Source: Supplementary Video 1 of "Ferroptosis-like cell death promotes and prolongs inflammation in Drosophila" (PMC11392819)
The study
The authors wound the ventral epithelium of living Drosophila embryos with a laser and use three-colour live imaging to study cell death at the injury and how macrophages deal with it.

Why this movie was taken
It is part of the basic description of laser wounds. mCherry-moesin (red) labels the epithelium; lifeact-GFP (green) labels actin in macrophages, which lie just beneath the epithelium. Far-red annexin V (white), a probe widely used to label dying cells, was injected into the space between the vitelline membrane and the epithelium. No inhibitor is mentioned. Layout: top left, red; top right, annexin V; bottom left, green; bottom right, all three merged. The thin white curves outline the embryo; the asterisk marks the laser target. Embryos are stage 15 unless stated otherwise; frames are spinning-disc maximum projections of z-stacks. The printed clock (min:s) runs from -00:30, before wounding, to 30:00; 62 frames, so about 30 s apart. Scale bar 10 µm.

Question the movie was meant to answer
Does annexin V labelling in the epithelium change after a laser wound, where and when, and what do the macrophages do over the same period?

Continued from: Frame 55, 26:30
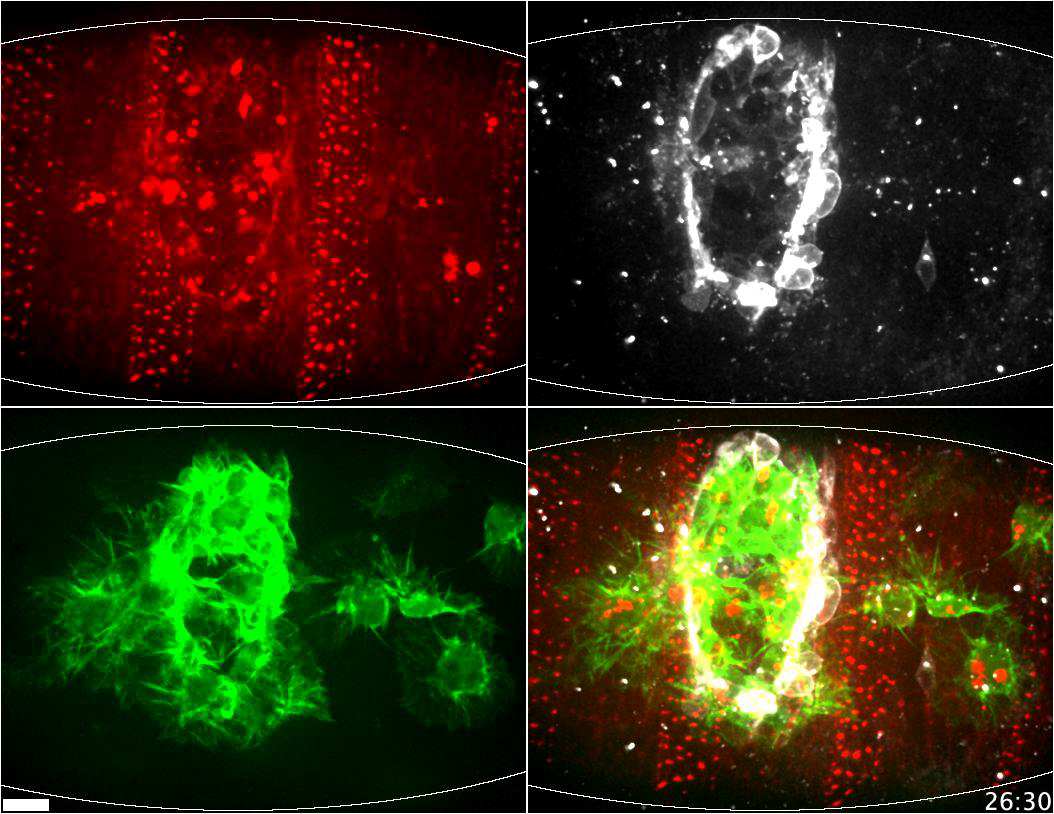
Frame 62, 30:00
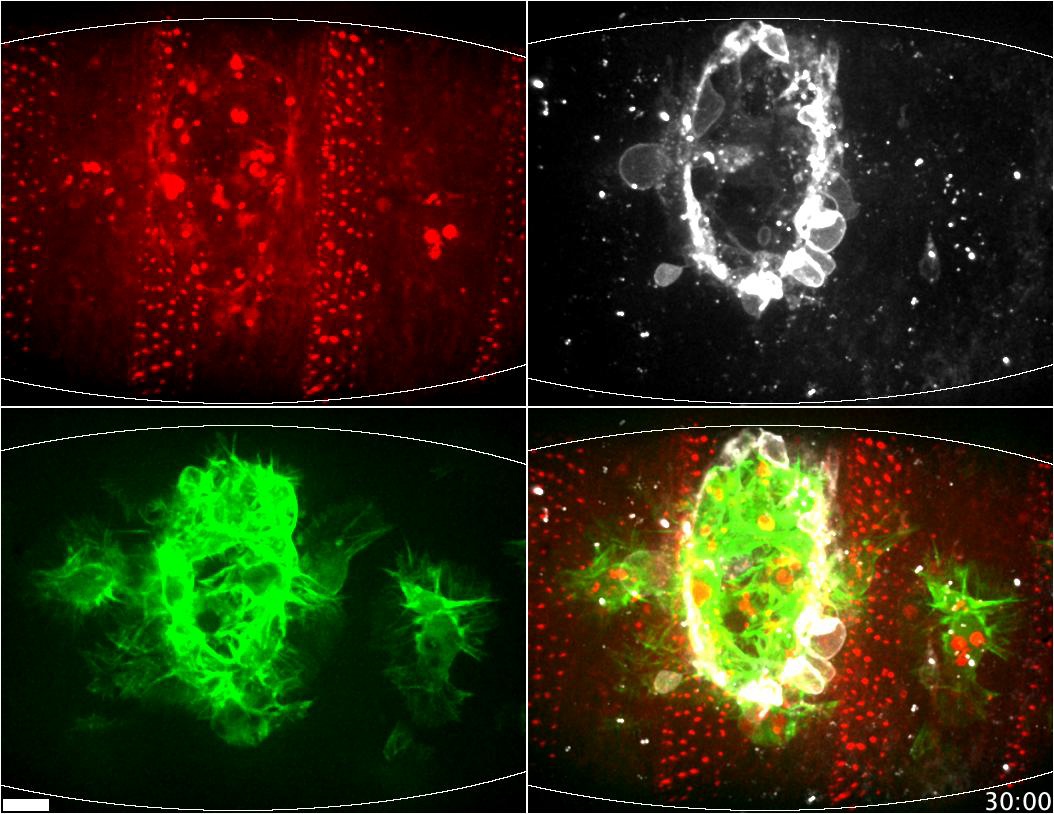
Damaged membrane at the rim is still swelling outward half an hour after wounding. Across the wound from the intact belt, an annexin V-positive swelling that was absent at 26:30 is already about 7 µm wide at 27:00 and balloons to about 10 µm by 30:00. Another pushes outward near one end, while belt-side swellings enlarge. Smooth outlines without an actin cup suggest swelling-driven detachment of membrane from the cortex, as in necrosis, although annexin V alone does not report whether the membrane is intact. A cargo-bearing macrophage condenses beside the new balloon without visibly enclosing it.

The upper belt-side rim thins into strands and hollow fragments, which uptake, rupture or displacement could explain. Macrophages reduce one opening in their cover to a small round hole; the other, containing diffuse annexin V-positive debris, persists.

The rounded recruit beyond the belt resumes its approach, moving about 9 µm beneath the belt and spreading a fan at the crowd's edge. It breaks from the stalled neighbour after 29:00, which now contacts the other cargo-bearing cell. Recruitment thus continues, but the labelled ring remains largely uncleared and the wound open.

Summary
Stage 15 epithelium is a sealed sheet, with macrophages patrolling beneath it. The laser broke that seal, the flanking belts sprang about 3 µm apart, and the cells at the centre were probably destroyed. By 00:30 surviving membrane beside the intact denticle belt bound annexin V, and by 07:00 the label formed a nearly complete ring, strongest on that side. Such speed suggests rupture letting the probe in, or rapid phosphatidylserine exposure, rather than classical apoptosis.

Macrophages lined the belt-side margin by about 05:00, advanced from both sides and covered the bed by 14:00. Their sheet then parted from 16:30, nearly resealed by 22:30 and reopened, as cells shifted and further recruits arrived haltingly. Meanwhile the labelled rim changed form: rods and strands appeared inside it, and from about 17:00 smooth swellings rounded up outward, one reaching about 10 µm by 30:00. Moesin sharpened along the margin, consistent with actin-cable assembly, but the opening narrowed only slightly, by at most about a fifth of its width and not along its length. At 30:00 most of the rim remained uncleared.

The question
Yes: annexin V labelling rises within about a minute, at the wound margin first; the centre gains only weak label, slowly. The target is unlabelled at –00:30; the belt-side margin is labelled at 00:30 and intense by 01:30, and the wound is ringed by 07:00. Label then spreads into internal debris (12:30–22:30) and balloons (17:00–30:00). Macrophages arrive after labelling begins, cover the bed by 14:00 and remain in a shifting crowd at 30:00.

The movie answers where, when and what macrophages do clearly for this one wound. It answers only partly what the label means: it cannot separate lipid exposure from rupture, and necrotic cells elsewhere can expose phosphatidylserine before rupturing (PMC10113483). In a companion wound from the same study, rim cells take up the membrane-impermeant dye SYTOX as well as annexin V, while the core is rich in SYTOX and poor in annexin V, so a necrotic rim is likely here too. The movie shows no unambiguous engulfment, though the thinned belt-side rim might reflect some.

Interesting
1. Rim membrane balloons outward 17–30 minutes after injury, and the largest balloon appears within one 30-second interval. This suggests delayed necrotic swelling of damaged cells, perhaps osmotic; a longer companion movie, whose authors call such corpses ferroptotic, shows them persisting well beyond 30 minutes while macrophages crowd around. I am fairly confident about the swelling, less about its cause in this wound. Test with an impermeant DNA dye, a lipid-peroxidation reporter and ferroptosis inhibitor, calcium imaging and altered osmolarity.

2. Macrophages crowd and overlap without dispersing, although contact normally makes them repel one another (PMC4398973), yet their cover repeatedly opens and reseals. Wound signals may suppress contact repulsion, and the sheet may temporarily seal the bed or merely be traffic. The behaviour is clear; its function is a guess. Test with differently coloured macrophages, dye leakage through the gaps, and wounds lacking macrophages.

3. An annexin V-positive spindle beyond the belt, faint by 05:00 and clear by 10:00, is overlapped by a macrophage from about 20:00 and left behind, still labelled, at 30:00. It becomes labelled only after wounding, so it could be a distant dying cell or a shed remnant, ignored because the wound distracts macrophages. I am unsure of its identity and depth. Test with cell-type and caspase reporters, z-sections and unwounded controls.

